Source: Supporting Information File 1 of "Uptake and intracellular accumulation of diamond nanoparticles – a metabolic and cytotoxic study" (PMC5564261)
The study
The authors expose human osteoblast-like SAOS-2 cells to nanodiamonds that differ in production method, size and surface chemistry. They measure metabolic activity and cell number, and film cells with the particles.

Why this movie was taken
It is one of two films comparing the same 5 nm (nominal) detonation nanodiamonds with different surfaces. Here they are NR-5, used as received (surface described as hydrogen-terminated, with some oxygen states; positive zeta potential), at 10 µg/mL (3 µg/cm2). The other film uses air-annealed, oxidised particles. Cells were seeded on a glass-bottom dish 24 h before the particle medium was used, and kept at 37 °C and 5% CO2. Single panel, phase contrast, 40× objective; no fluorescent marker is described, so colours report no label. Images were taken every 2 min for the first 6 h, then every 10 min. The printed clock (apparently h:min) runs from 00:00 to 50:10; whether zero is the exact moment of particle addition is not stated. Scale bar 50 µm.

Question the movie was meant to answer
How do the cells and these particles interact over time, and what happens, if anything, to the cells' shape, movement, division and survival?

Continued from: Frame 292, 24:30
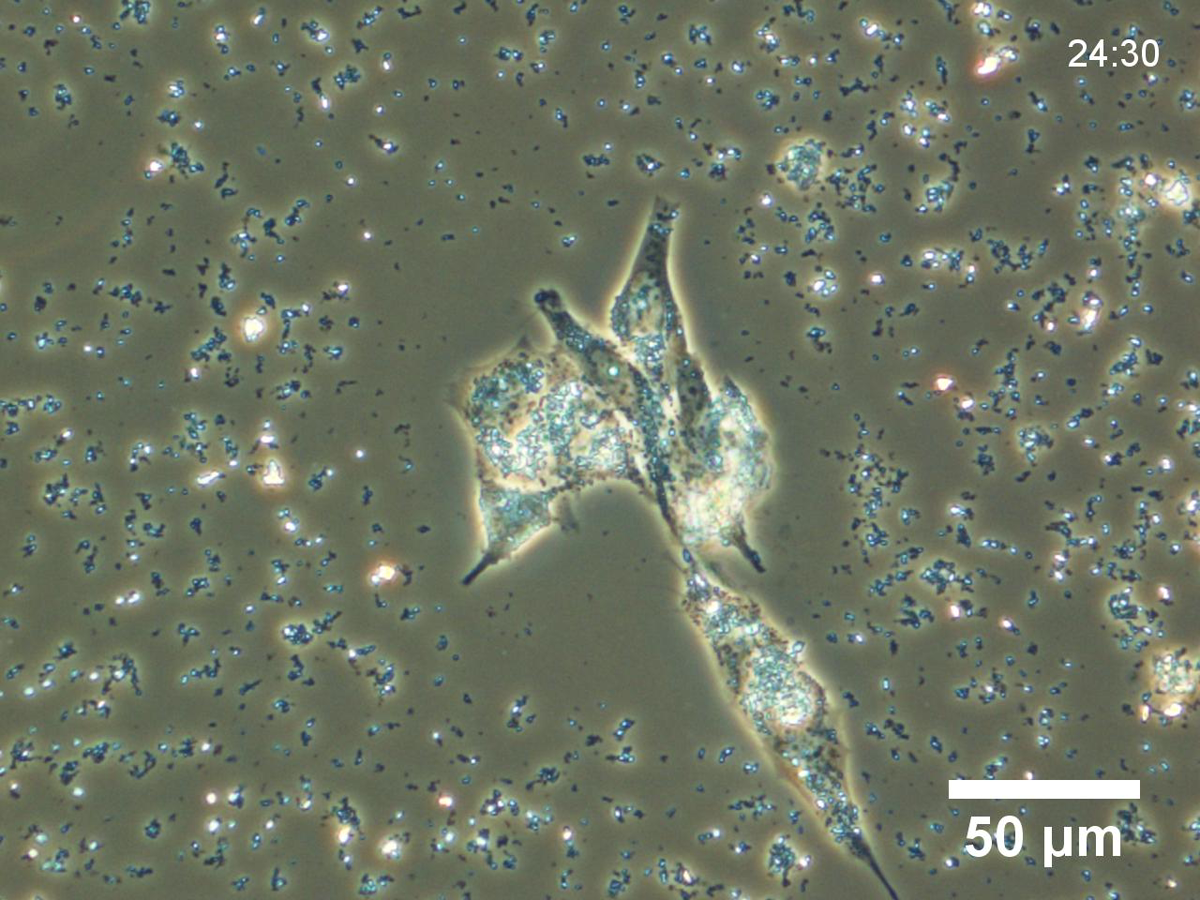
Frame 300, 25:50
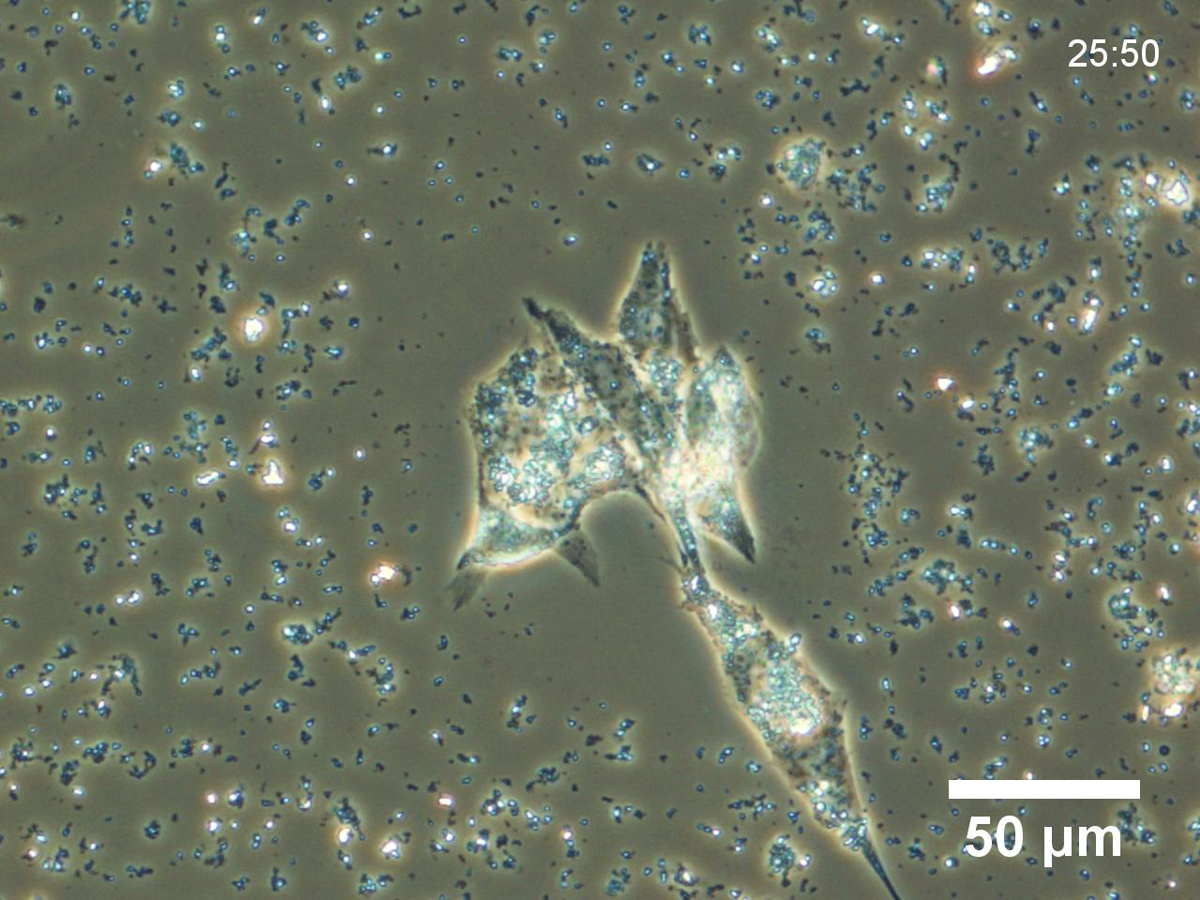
The cells keep probing, and the small lower-left daughter now commits to two protrusions at once. Beside its tail it grows a second process, starting as a short dark spike, club-tipped by 25:00 and reaching roughly 15 µm by 25:20; this then pales and widens into a thin triangle. The older tail forks and also pales. Fading from dark to pale probably means a thick, actin-rich protrusion is flattening onto the glass, with little granular cargo entering it. The smooth concave edge between the two processes suggests contractile tension between adhesion sites.

The top cell reverses: its tip draws back about 12 µm, mostly from 24:40 to 25:20, then holds. So "following its process" in my last note was only temporary. The slender central cell broadens while keeping its upper spike, and the right-hand cell's lower process forks briefly, then thickens into a wedge. No cell divides, detaches or dies, so these loaded cells still switch readily between extension and retraction.

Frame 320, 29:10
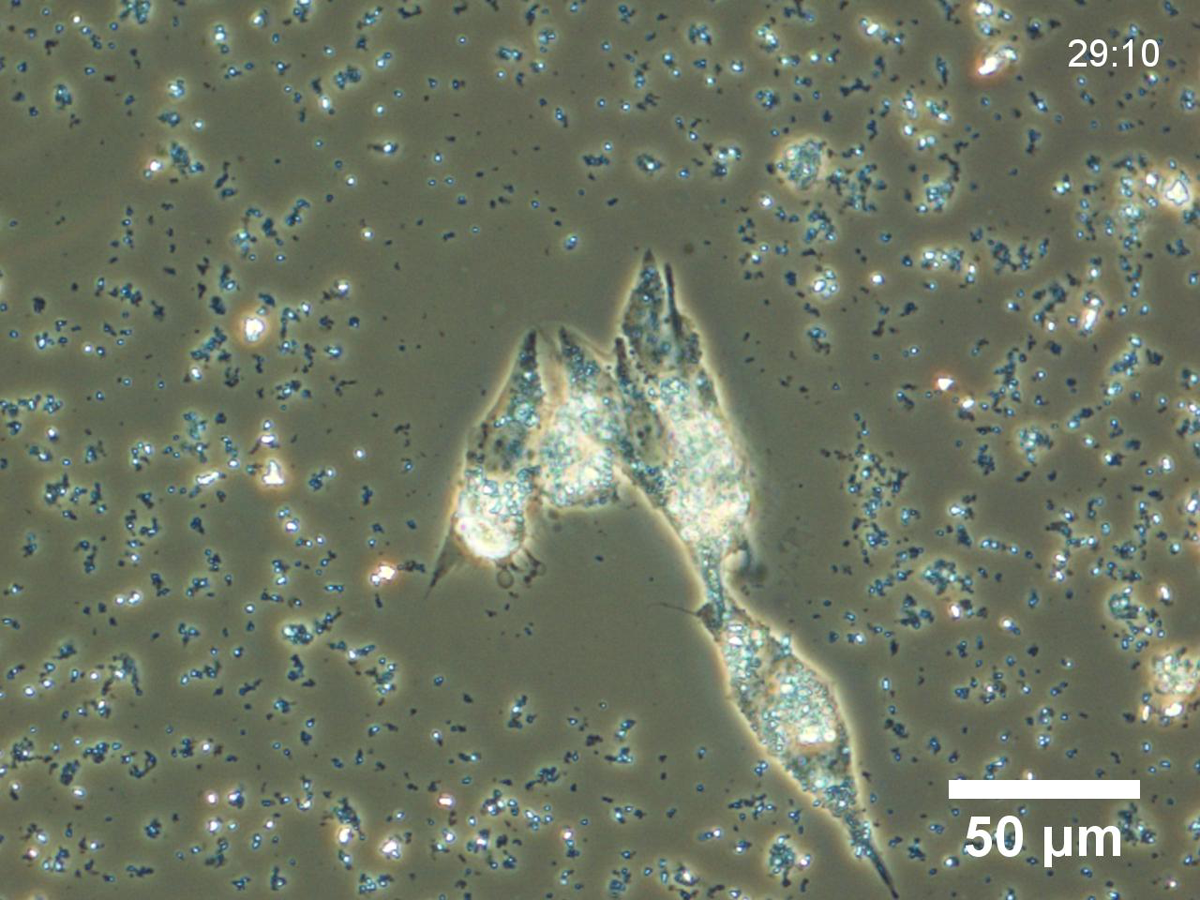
The island shifts from probing toward contraction. The left-hand cells draw into narrower, brighter, thicker bodies, and pale gaps open between them down to their shared base, so actomyosin pull is probably overcoming spreading and loosening contacts. The small lower-left daughter first lengthens its tail by about 12 µm by 27:30. It then rounds up its body and, between 28:40 and 29:10, loses its second process and partly withdraws the tail. The right-hand cell thickens and retracts its wedge from about 28:00.

Pale, granule-free loops then stand on the glass at the small daughter's lower edge, where the second process had been, and a dark rounded body lies where the wedge was. The loops appear exactly as the process withdraws, so they are probably membrane left anchored while the cytoplasm pulled away, although small blebs would look similar. The dark body may be a bleb or a retraction remnant; whether these persist will help tell.

Protrusion continues: spikes sharpen along the top, and the long lower cell sprouts a thin filament at its neck.

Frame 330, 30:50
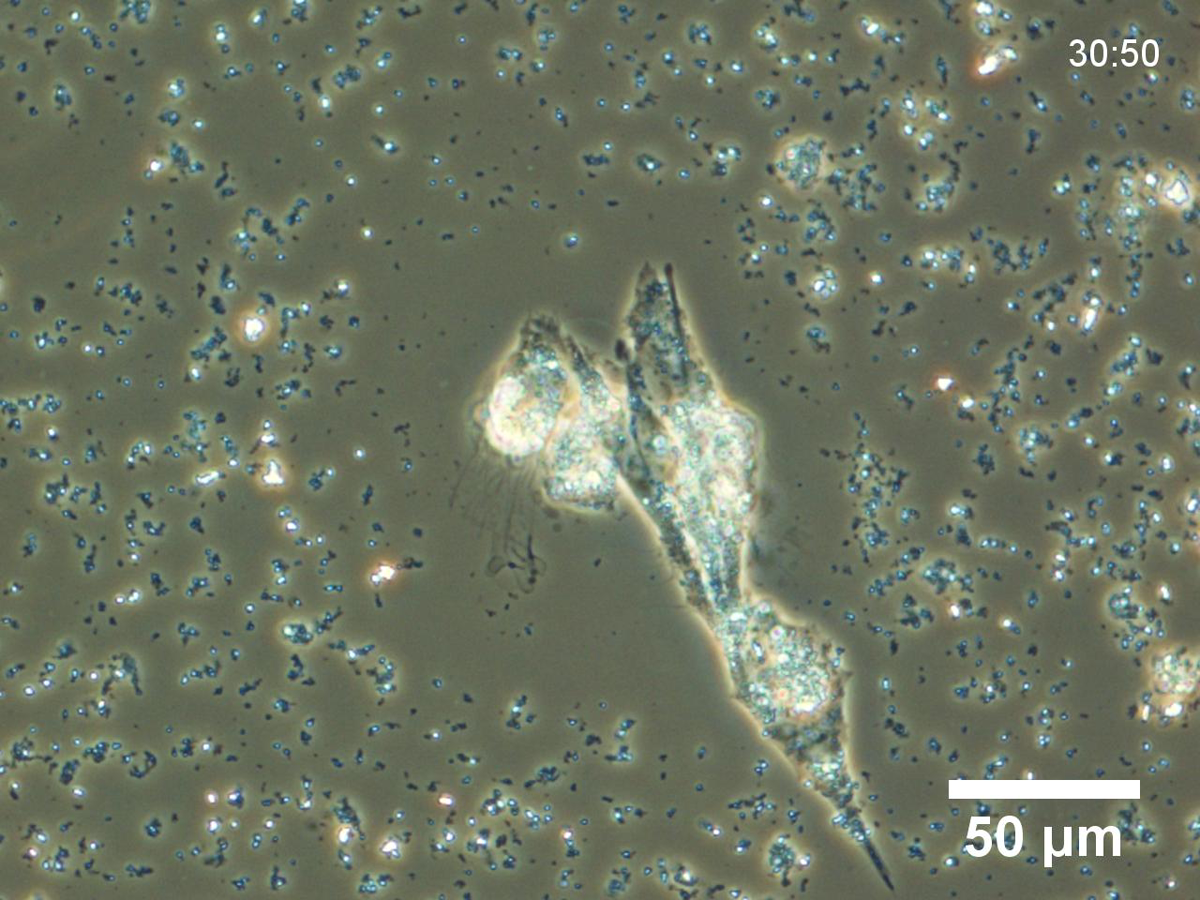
The small lower-left daughter finally lets go of the glass and recoils into the island. Its remaining tail is gone by about 29:40, but the body is held until 30:40; by 30:50 it lies roughly 25 µm farther up, rounded, bright and packed into one mass with its upper neighbour. Such a slow hold and sudden release suggests actomyosin tension breaking or peeling its last rear adhesions. A fan of fine retraction fibres marks its path, and the pale loops stay on the glass at their ends, as anchored membrane remnants would. They may be migrasome-like, since migrasomes begin as swellings on retraction fibres (PMC9950420). The rounding could precede mitosis or death, but retraction explains it more simply.

Across the island, the long lower cell's body draws up about 10 µm toward the right-hand cell while its tail stays anchored, and granule-filled cytoplasm broadens the neck between them. Small round bulges dot several margins, so mild stress remains possible; no cell fragments or fully detaches.

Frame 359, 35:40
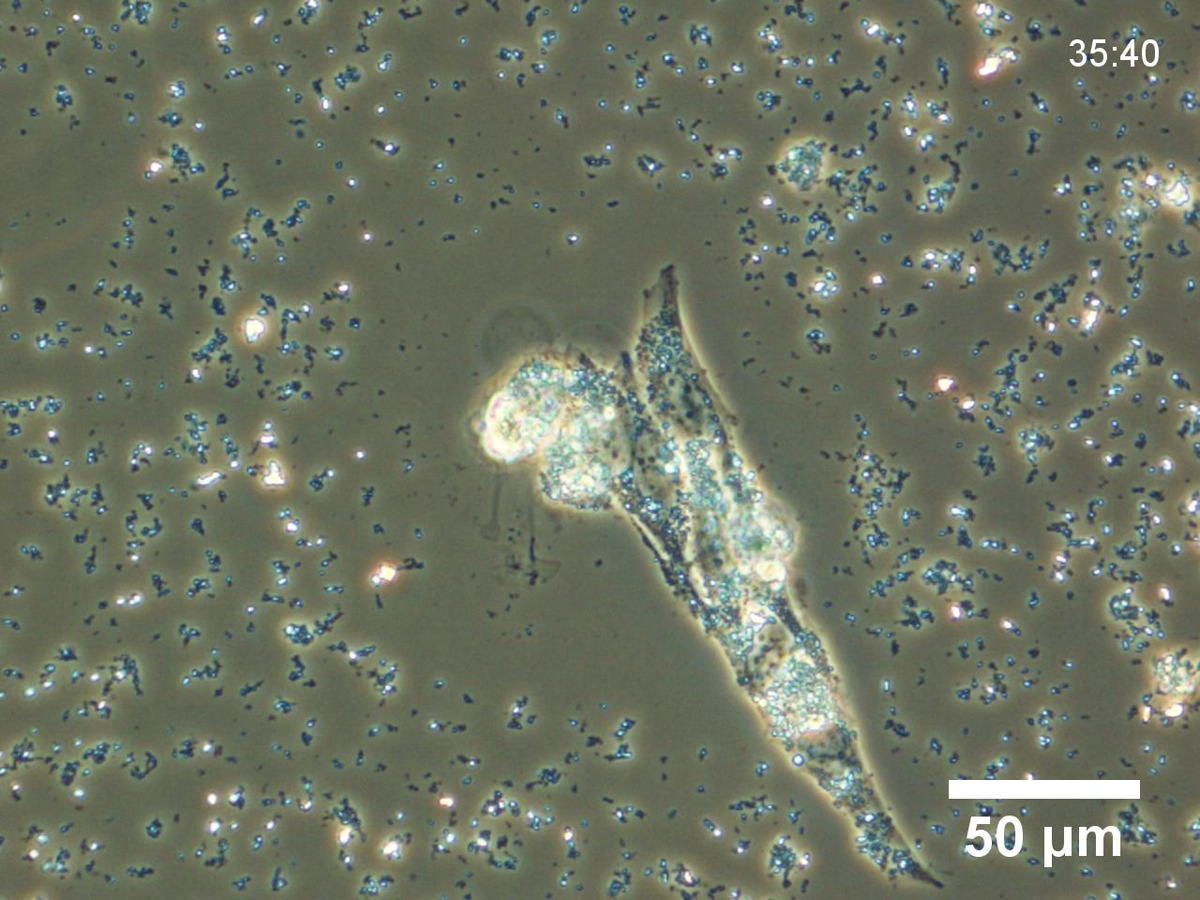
The island splits into two behaviours: the left-hand cells stay contracted and fall almost still, while the right-hand chain spreads and aligns. At 31:00, ten minutes after the recoil, a dark, granule-free sphere about 8 µm across balloons from the upper edge of the left-hand rounded mass. It swells to about 15 µm by 31:30 and 18 µm by 32:30, paling as it grows, and never retracts. In oncosis, membrane detaches from the cytoskeleton and pressure swells it outward (PMC3513597), though the right-hand cell survived a similar sphere earlier. Here the mass afterwards keeps its granules nearly fixed for more than four hours, about as static as clumps stuck to the glass, whereas the earlier mitotic spheres churned between frames. Ordinary division is unlikely, and death of the small daughter, perhaps with its upper neighbour, is now likely but not proven without a viability dye.

The right-hand cells look healthier. Their thick body slides roughly 25 µm toward the lower cell, filling the neck, and the chain becomes a smoother spindle, probably through mutual traction and renewed adhesion. As the cells flatten, pale nuclei with dark nucleoli reappear in the central cell by about 34:00 and in the lower part of the chain by 35:40. The lower tail advances about 13 µm, mostly after 34:00, so these loaded cells still protrude.

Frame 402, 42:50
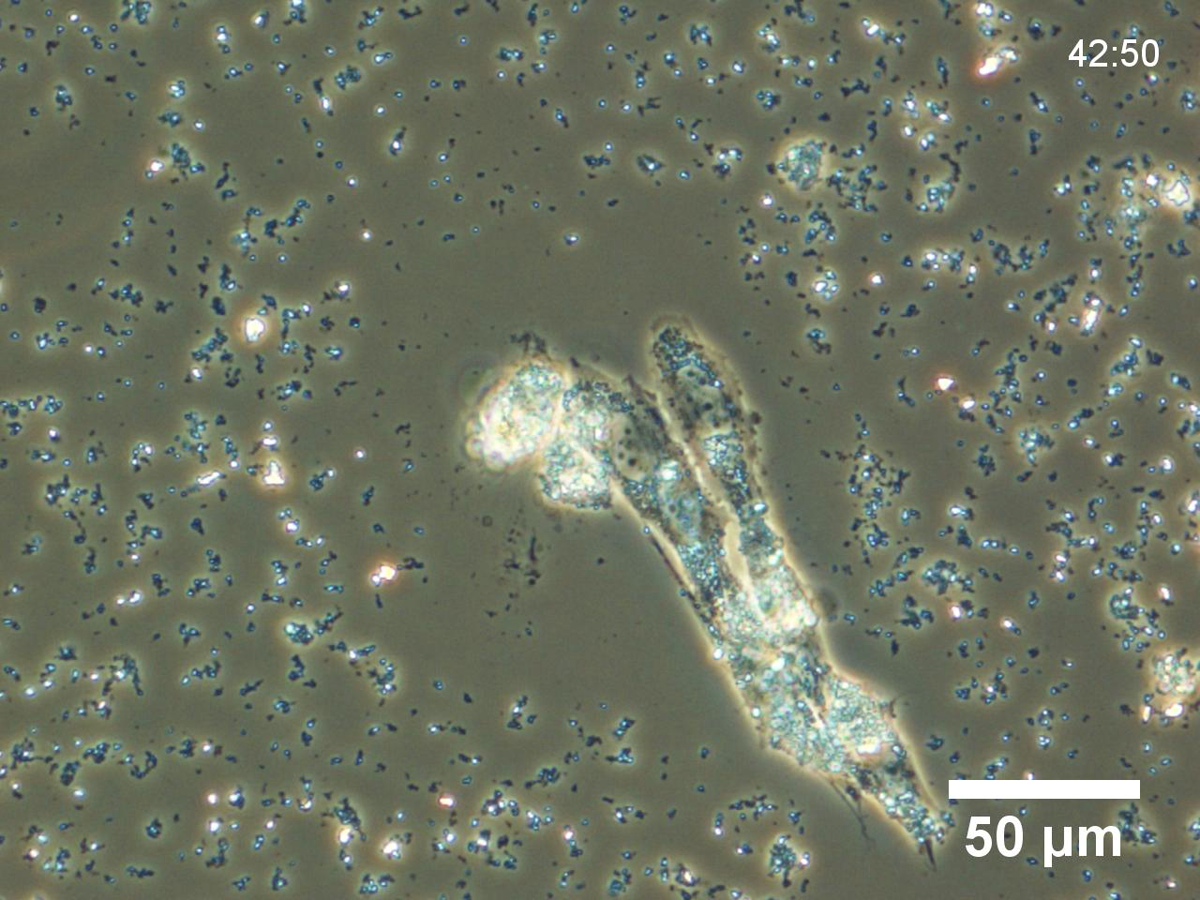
The right-hand chain gives up its stretched shape and gathers its mass toward its lower end, so the spreading I reported at 35:40 was temporary. Its thick, granule-filled body slides about another 20 µm downward, and a pale cleft opens between the top and central cells, widest around 39:20–41:40 and narrower by 42:50. The top cell withdraws its point by about 13 µm and becomes blunt. The tail shortens by several micrometres, leaving fine strands at its flank, probably retraction fibres. Actomyosin contraction and weakened cell-cell contact would explain this. Nucleoli remain clear in the top and central cells, while granules cover the lower nucleus again.

The left-hand mass, by contrast, stays round and almost motionless, now for about 12 h without cleaving. The pale sphere above it wrinkles from about 37:00 and crumples into a dark, folded knob by about 42:00. That is collapse of a ballooned membrane, not renewed ruffling. Small bubble-like lobes also gather at the mass's outer margin. Together with the frozen granules, this strengthens the case for death of the small daughter and perhaps its neighbour, without fragmentation into apoptotic bodies.

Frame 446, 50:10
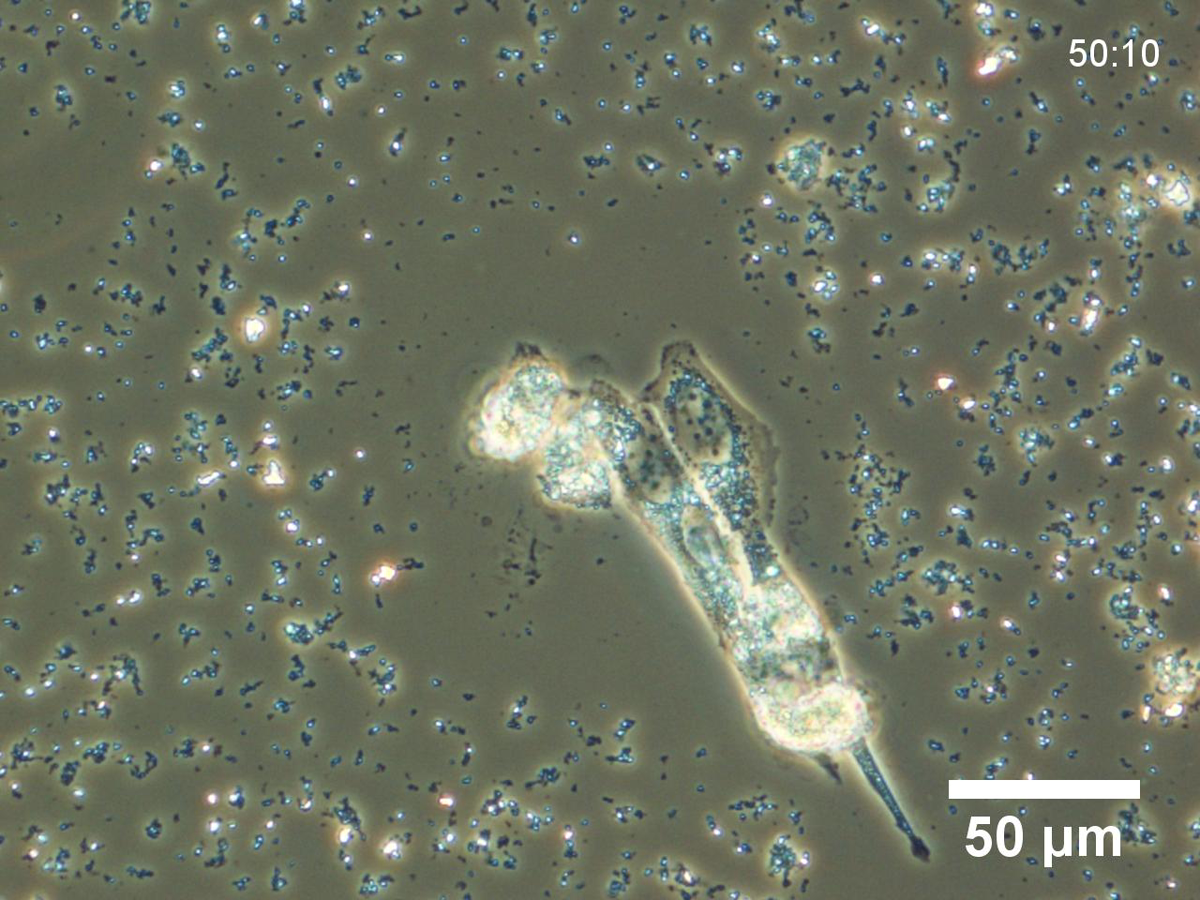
The lowest cell of the right-hand chain collapses toward its neighbours but keeps its front anchored. Its tail stays broad and granule-filled to 45:30; within about 20 min it draws most of its cytoplasm into a bright-rimmed body, leaving a straight, club-tipped tether about 35 µm long. Actomyosin contraction probably beat weaker adhesions while those at the tip held. The body is kidney-shaped from about 47:30 and, more than 4 h after rounding, has not cleaved, far longer than the earlier mitoses. It changes little in its last hours, so stress or death is more likely than delayed mitosis, though retraction alone remains possible.

The top cell instead flattens: dark ruffles along its outer flank from about 45:00 give way to a thin, sparsely loaded lamella, and the cleft beside it narrows to a line. Nuclei with nucleoli remain clear in the upper chain, so these cells are alive and motile. The left-hand rounded mass, after 19 h, still has its granules frozen in place and its crumpled membrane knob, as expected of dead cells that stay attached.

The recording ends with one or two cells probably dead and no division since the fifth; without matched untreated cells, a particle effect on survival or cycling cannot be judged.

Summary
SAOS-2 cells use actin-driven protrusion, adhesion and contraction to explore the glass, and here the same machinery gathers particles. Nanodiamond agglomerates settle onto cells and glass within the first hours. By 02:14 the cells carry about three times the coverage of nearby glass. At 04:06–05:58 cells pull in individual clumps, and at 18:00–19:20 another cell carries clumps up its extended tail. By 10:50 a compact, granule-packed island sits in cleared glass, with granules partly excluded from nuclei, probably in endosomes and lysosomes. Between 16:30 and 22:00 five of the six cells round and divide; most daughters regain adhesion within tens of minutes and keep the load. From 22:00 one cell swells large blebs yet survives, and the cells extend and withdraw processes until 25:50. After 29:10 contraction dominates: a small daughter recoils at 30:50, a membrane balloon swells from its rounded mass at 31:00, and that mass then stays frozen to the end, so one or two cells have probably died. The right-hand chain keeps moving, but by 45:50 its lowest cell is a bright, rounded body on a long tether.

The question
The movie answers it partly. It clearly shows that cells actively collect NR-5 agglomerates: three captures, and cleared glass at 10:50 that still lies largely bare at 50:10. Uptake is probable but unproven, because phase contrast cannot separate internal from surface particles. Heavy load does not block protrusion, migration or division (17:00–23:00). Survival is less secure: the ballooning at 31:00 and 19 h without movement suggest death of one or two left-hand cells, although no viability dye confirms it. The late rounding and the lack of division after 22:00 could reflect particle stress, but also cell-cycle timing, crowding within the island or imaging. The companion films, with oxidised particles and without particles, both become visibly more crowded over about 70 h. However, the particle-free one is denser, older and at lower magnification, and bright rounded cells also appear with the oxidised particles, so one island cannot assign a cause.

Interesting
First, five divisions cluster within about 5.5 h, then none is seen for 28 h. Shared ancestry could explain the cluster; the silence could mean cell-cycle slowing or damage. Confidence is high in the pattern, low in the cause. FUCCI-reporter cells filmed with and without particles would test it.

Second, the slowest mitosis (about 90 min to furrow) gives unequal daughters, and the smaller later recoils, lies beside a ballooning membrane and stops moving. The balloon grows from 8 to 18 µm, pales, then crumples by about 42:00, which resembles oncotic blebbing (PMC3513597) more than apoptosis. Off-centre spindle positioning or chromosome missegregation, perhaps aided by bulky cargo, could link mitosis and death. Confidence is moderate in death, low in the link. Labelled histone and tubulin, plus a viability dye, would test it across many loaded and unloaded cells.

Third, the recoiling daughter leaves remnants on the glass at 30:50, and a patch there still remains at 50:10. They may be retraction fibres or migrasomes, possibly exporting particles. Confidence is moderate for membrane, low for export. Tetraspanin-4 labelling with correlative electron microscopy would test it.

